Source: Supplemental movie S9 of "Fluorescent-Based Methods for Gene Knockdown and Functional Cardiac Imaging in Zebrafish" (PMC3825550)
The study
The authors inject zebrafish eggs with morpholinos (antisense oligonucleotides) against cardiac troponin T (tnnt2a), together with a control morpholino carrying the red fluorophore lissamine, whose brightness is used to estimate the dose each embryo received. They then examine the hearts of the living embryos.

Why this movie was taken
It belongs to a set comparing embryos given a high dose (10 µM) of control morpholino or of a translation-blocking tnnt2a morpholino. This embryo, at 60 h post-fertilization, received the control morpholino, which theoretically has no target in the zebrafish genome. The study used poorly pigmented nacre mutants for their transparency. Single panel, bright field, inverted microscope, focused on the pericardial area; no fluorescent marker is shown. There is no printed clock or scale bar. The frame interval of this file is not stated; the paper's other heart recordings ran at about 20 frames per second.

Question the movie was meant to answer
What do the heart's form and movement look like in an embryo injected with 10 µM control morpholino?

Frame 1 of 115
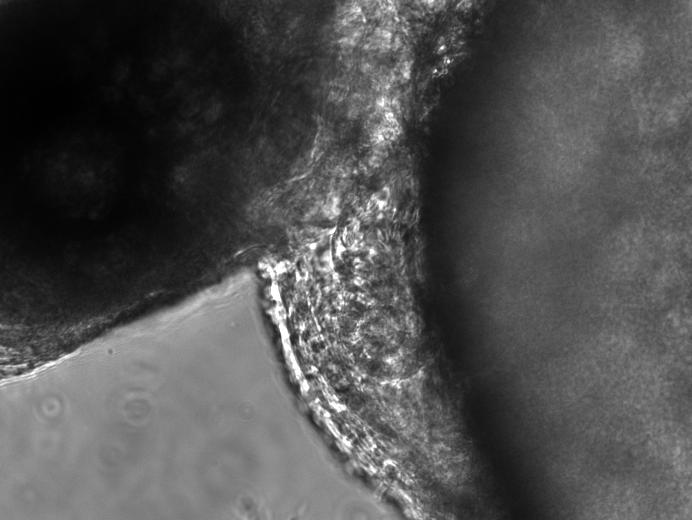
The heart of this 60 h zebrafish embryo sits in its pericardial sac, wedged between the dense head and the large, opaque yolk, with the thin body wall separating it from the surrounding medium. At this age the heart is known to be a looped pump with two main chambers: blood crosses the yolk into the atrium, passes through the atrioventricular canal into the ventricle and leaves by the outflow tract. Cardiomyocytes contract when calcium binds the troponin complex on their thin filaments; troponin T, encoded by tnnt2a, anchors that complex to tropomyosin. In other work, embryos lacking it have a silent heart and later a swollen pericardium. The control morpholino should spare tnnt2a, so this embryo tests whether a 10 µM injection alone disturbs heart form or beating.

Here the sac looks compact: textured tissue fills the gap between body wall and yolk, without the wide, clear fluid space of marked oedema. A rounded, granular mass with a curved lower border, lying against the yolk, is probably a chamber wall and the blood cells inside, though unstained tissue overlaps too much to name the chamber. One still frame cannot show contraction or the phase of the beat.

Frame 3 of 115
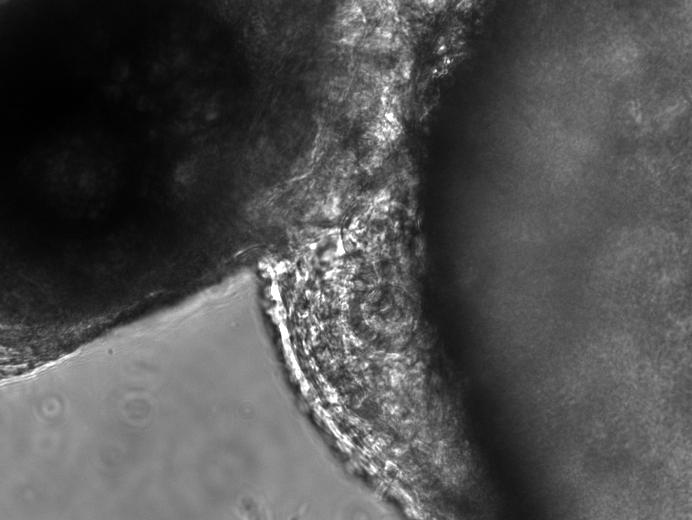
The heart is beating: a chamber beside the yolk contracts over these frames, so its cardiomyocytes can generate force. The rounded mass noted earlier draws in its curved lower border, mostly in the first step and only slightly in the second. It ends as a smaller set of concentric rings, probably a thickening wall around a narrowing lumen seen nearly end-on. Head and body wall hold still, so drift of the whole embryo cannot explain this.

Underneath, a calcium rise presumably releases the tropomyosin block on the thin filaments through troponin, letting myosin pull. This is the step that loss of tnnt2a would disable, so the motion fits an intact contractile apparatus. Toward the head, another curved border shifts slightly toward the yolk, either a neighbouring chamber changing volume or tissue pulled by the contraction. The chamber could be the ventricle, but without visible blood flow between chambers its identity remains a guess, and this short stretch cannot show rhythm.

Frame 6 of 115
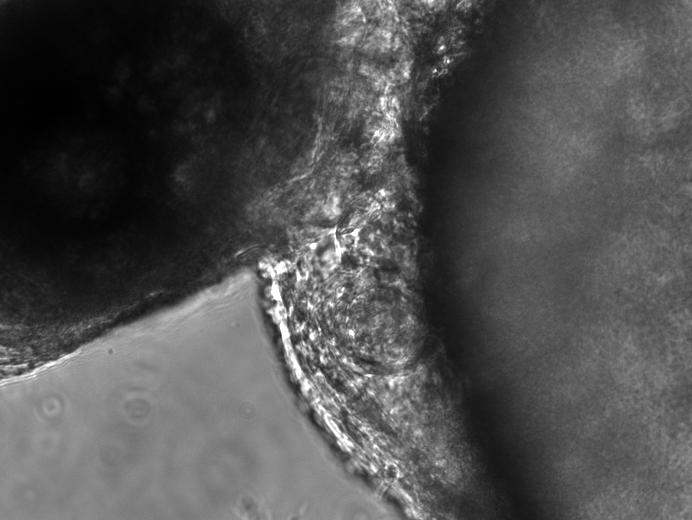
The chamber beside the yolk now relaxes and refills, turning the contraction seen earlier into most of a beat. It stays tight for one more frame. Its lower border then moves outward over the next two, and the small rings open into a broad, rounded chamber with granular contents, probably blood cells. As calcium is pumped back into the sarcoplasmic reticulum and out of the cell, troponin presumably lets tropomyosin block myosin again, so the wall slackens and incoming blood can stretch it.

Toward the head, a neighbouring rounded structure stands out, but it is small at the same time as the lower chamber: the wall it turns toward the body wall is drawn furthest in, and starts back outward only as the lower chamber fills. The two profiles are therefore small together and begin to widen together, instead of trading volume. They could be two parts of one chamber, or one could be carried by the other. Without traceable blood flow, I still cannot name either one. The recovery shows that the control-injected heart relaxes as well as contracts.

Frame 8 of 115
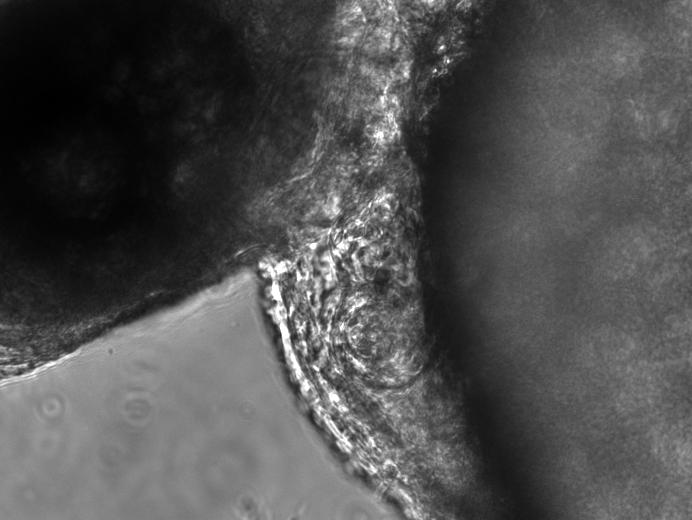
The chamber beside the yolk reaches a late-filling position, and the outward travel of its lower border slows: it moves clearly in the first step and about half as far in the second. That slowing would fit a relaxed wall nearing the end of its stretch, before the next calcium rise. Much of this movement is displacement, though, because a dark spot at the chamber's headward edge moves the same way by a similar amount. The neighbouring chamber may be pushing it, or the beating heart may be swinging on its attachments.

Fine concentric arcs reappear inside, nearer the body wall, while the lower border is still extended. Rings alone are therefore a weaker sign of contraction than I suggested earlier; they could be inner wall layers brought into focus as the heart moves. They could also mark early tightening, which an inward-moving border would confirm. Headward, the neighbouring profile widens over the same frames, its wall travelling toward the body wall. Both profiles are thus filling, or being carried outward, together; blood flow remains untraceable.

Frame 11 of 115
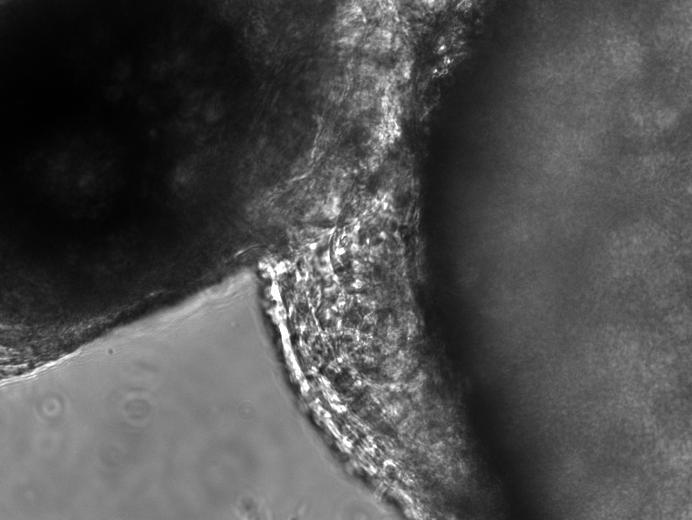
The headward profile reaches its widest just as its neighbour is full, then starts to draw in. Its wall keeps moving toward the body wall through the next two frames and has turned back by the last. Ringed and granular outlines, probably blood cells and wall layers, crowd its interior while it is wide, as expected of a chamber near the end of filling, though a swing of the whole heart could add to the movement.

The chamber beside the yolk passes from full to contracting. Its inner rings close around a small centre and then dissolve into granular texture while its lower border stays extended; in the last frame that border fades and moves inward. Rings that close before the outer edge travels fit the early tightening considered earlier, although twisting, or a different wall layer in focus, remains possible. The two profiles reach their full size within about a frame of each other. An atrium emptying into a ventricle should be more offset than that, so these may be two parts of one chamber, or neighbours moved by the same beat. Blood transfer between them is still not visible.

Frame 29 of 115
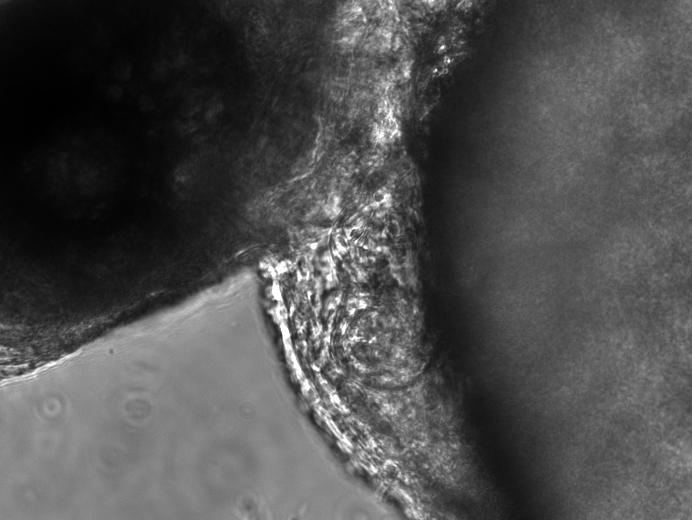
The control-injected heart keeps beating in the same sequence, contracting and refilling twice more, and the repeats now give the first evidence about rhythm. The chamber beside the yolk passes through its smallest size twice, a little over ten frames apart, and fills fully after each. If the file runs near 20 frames per second, that is a little under two beats per second, plausible for this age (92 ± 36 per minute at 70 h in PMC3751826), but the interval is unconfirmed.

The inner rings again close and break into granules just before the lower border pulls inward, which favours early contraction: the wall may thicken into the lumen before its outer edge visibly moves. Refilling then carries the border outward over a few frames. The headward profile again shrinks with this chamber and is wide when it is full, so the two act nearly in phase, as parts of one chamber or mechanically tied neighbours would. The sac shows no new fluid space, so pumping appears stable, though forward blood flow remains unseen.

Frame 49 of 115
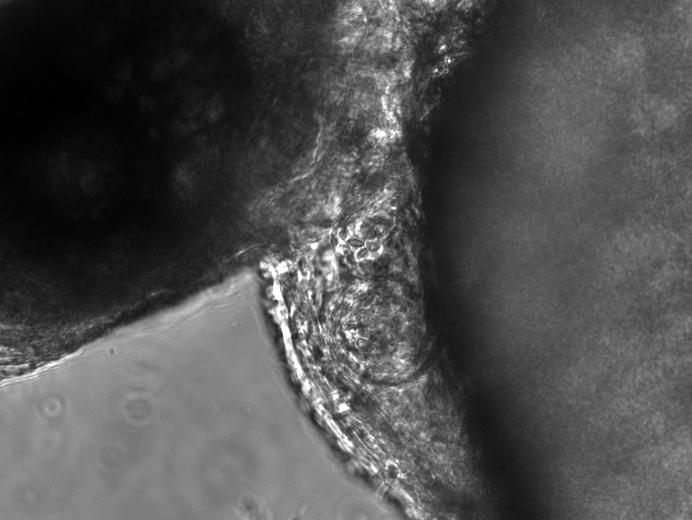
The control-injected heart holds a steady beat. The chamber beside the yolk is extended again, as it was ten and twenty frames earlier, so its cycle of a little over ten frames persists without a visible pause. In the latest beat its lower border lingers near full for about two frames, draws in over about four, then returns in about four, slowing as the chamber fills. Such regularity fits orderly pacemaker firing and conduction, which nothing here records directly.

The blood itself is now clearer. Just headward of the full chamber, a cluster of separate, oval, sharply outlined cells appears, probably erythrocytes in the neighbouring lumen, and a similar outline lies inside the chamber by the yolk. The cells show while the headward profile is widening, as expected if it is taking in blood. This strengthens the earlier reading of granules as blood cells. The same phase one beat before did not show this cluster, so the cells probably shift between beats, though focus could contribute; their net direction remains unresolved.

The sac shows no added fluid space, as expected if the control morpholino leaves troponin T function intact.

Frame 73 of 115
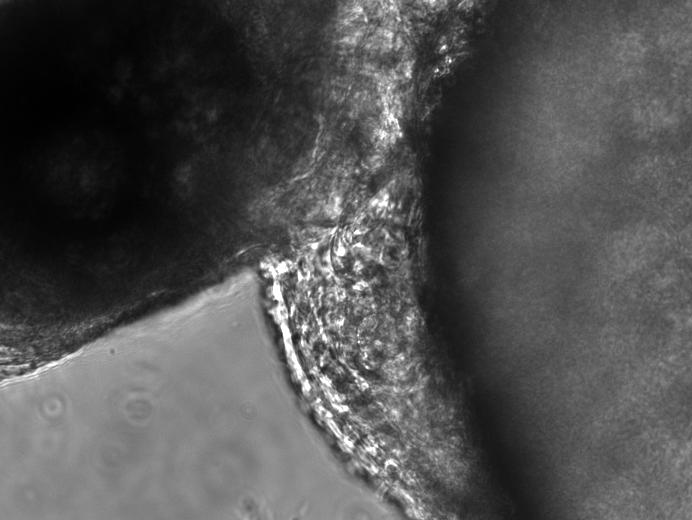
The control-injected heart has kept its steady beat. The chamber beside the yolk is just past full and beginning to contract, its lower border faded. It was also full two cycles after the previous note. Ten frames earlier it had already drawn in slightly further, as expected for a beat a little longer than ten frames; against that beat the rhythm does not drift.

The lower border draws in over about four frames, is smallest for only a frame or so, springs back over about two frames, then slows and lingers near full. A quick recoil followed by slow filling fits a wall that relaxes fast as calcium is removed, although motion of the whole heart adds to it. The headward profile is wide while its neighbour is full and small while its neighbour is small, peaking within about a frame of it. That argues against two chambers taking turns, and favours parts of one chamber or a mechanically shared movement; atrium and ventricle still cannot be told apart.

The sharply outlined blood cells do not recur in the same arrangement, consistent with blood moving, though focus may contribute. The sac shows no added fluid space.

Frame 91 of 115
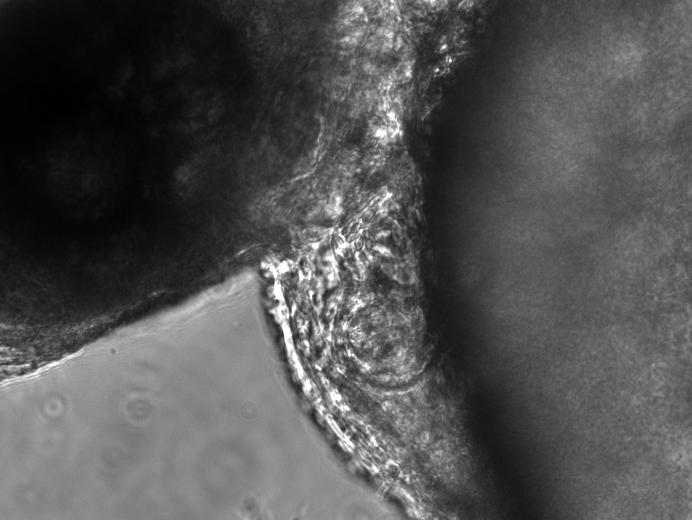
The control-injected heart completes nearly two more beats without a visible change in rhythm or form. The chamber beside the yolk is full again, matching its state ten frames earlier, so pacemaker firing and conduction still look regular. Within the latest beat its lower border pulls in over about four frames to a small, round profile, then recoils over about two frames and slows near full, as expected if calcium removal lets the wall slacken quickly before filling tapers off.

The concentric rings emerge while this border is still moving outward. Their appearance therefore does not mark contraction; they are more likely wall layers coming into focus, though their later closing could still be early tightening.

Headward, sharply outlined oval cells, probably erythrocytes, reappear while that profile widens, in an arrangement unlike that one beat before, consistent with moving blood. A dark gap between the two profiles recurs near full; it may be the atrioventricular junction, or a fold within one chamber, since both sides widen together. The sac remains compact, without visible oedema.

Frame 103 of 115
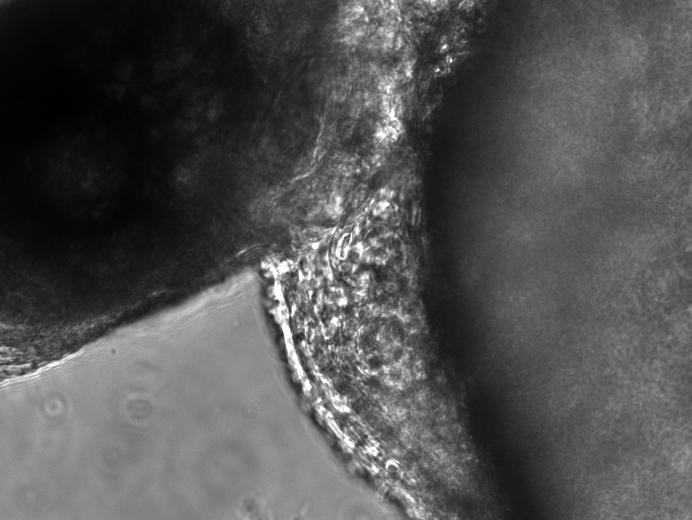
The control-injected heart completes another full beat and stands at the brink of the next at the same pace. The chamber beside the yolk regains a similar filled size, so neither rhythm nor extent of filling visibly declines. It is now probably starting to contract: its inner rings have narrowed to a small, beaded ring and its lower border has faded, as they did ten frames earlier just before that border moved inward. This repeat favours early tightening, with the inner wall closing before the outer edge travels, although a focal shift could contribute.

In this beat the border moves inward over about four frames and outward over a similar time, quickly at first and then slowly, as in the beats before. Headward, the oval cells, probably erythrocytes, have rearranged again. A small clear gap opens between the body wall and the headward profile when both profiles are small, and is covered as the headward wall swings back outward. It is possibly pericardial fluid making room for the moving heart, not persistent oedema.

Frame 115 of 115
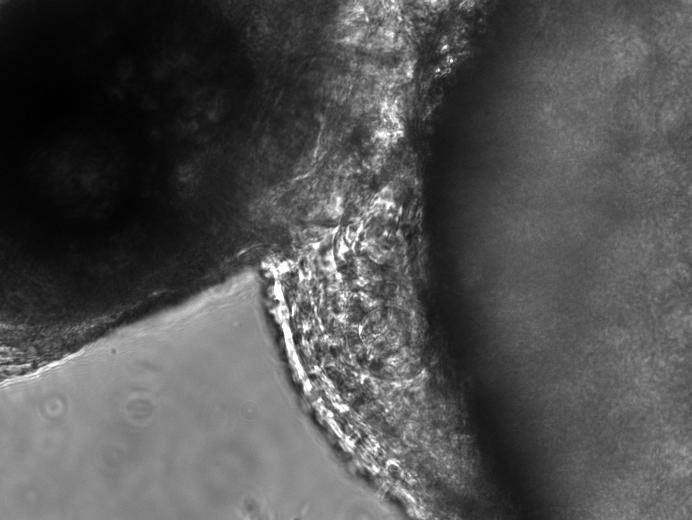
The control-injected heart completes the contraction it was beginning, refills and starts another at the same pace. The lower border of the chamber beside the yolk moves inward over about four frames, stays small for roughly two, then springs outward most quickly in the next two. It lingers near full before drawing in again, matching its position ten frames earlier.

This confirms that contraction was starting, but the inner ring does not keep closing: it looks slightly wider as the border pulls inward in both beats. Ring size therefore probably depends partly on which wall layer is in focus, weakening my claim that early tightening closes it. The headward profile is again wide while its neighbour is full and shrinks with it, so the two still move nearly together.

The steady pace and compact sac fit working pacemaking, conduction and troponin-dependent contraction. In this embryo, 10 µM control morpholino produces no obvious arrest or oedema, though subtler defects and net blood flow cannot be judged here.

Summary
The embryo's heart is a regular pump. Pacemaker impulses presumably raise cardiomyocyte calcium, and troponin, held on the thin filament by troponin T, then lets myosin pull. Over all 115 frames the chamber beside the yolk contracts and refills about eleven times without a pause. A beat lasts 10.4 frames, and single frames stray from that rhythm by no more than about 0.3 frame. At an unconfirmed 20 frames per second, that is about 1.9 beats per second.

The chamber draws in by frame 3, expands by frame 6, nears full at frame 8 and begins to contract again by frame 11. It is comparably full at frames 29 and 91, two and eight beats later. Each contraction takes about four frames; refilling is quick for two frames, then slow. The headward profile is widest within about a frame of its neighbour's full size and small when its neighbour is small, so the two do not alternate. Granules and oval outlines, probably blood cells, rearrange between beats. The sac stays compact, and the last frame catches another contraction beginning.

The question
At 10 µM control morpholino, this embryo has a compact heart in a pericardial sac without obvious oedema, and it beats regularly with both contraction and refilling. The movie answers clearly for beating and gross form: frames 3 to 8 show contraction and recovery, frames 8, 29 and 91 show repeated filling, and the rhythm is steady throughout. Two companion 10 µM control embryos also beat, every 8.5 to 9.3 frames, whereas a companion tnnt2a morphant (MO2, high fluorescence) shows no beat and a wide, clear sac. That fits tnnt2a mutants, whose hearts arrest before marked pericardial effusion at about 72 h (PMC6918781). This movie answers only partly for detailed form and function. The tissue overlaps, so atrium and ventricle cannot be named securely, and looping, ejection and net flow cannot be measured. No uninjected sibling is in view, so a mild injection effect cannot be excluded.

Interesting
1. The two profiles widen and shrink almost together, the headward one peaking at most about a frame later. They may be two regions of one chamber, or one chamber may be carried by the other as the heart swings. The shared timing is well supported, its cause is not. High-speed imaging of labelled atrial and ventricular myocardium would separate these.

2. Concentric rings appear within the yolk-side chamber at several phases, including while its outer border moves outward. They may be endocardium, cardiac jelly and myocardium crossing the focal plane, or inner wall layers deforming out of step with the outer wall. Confidence is low because focus could explain them. Light-sheet imaging of separate endocardial and myocardial reporters would test this.

3. Refilling has a fast and then a slow part in every beat. The fast part could be recoil of the relaxed wall and the slow part late filling, perhaps helped by another chamber, but whole-heart displacement is an equally good explanation for the slow part, so confidence is low. Recording at over 100 frames per second, while measuring chamber area and tracking erythrocytes, would distinguish these.

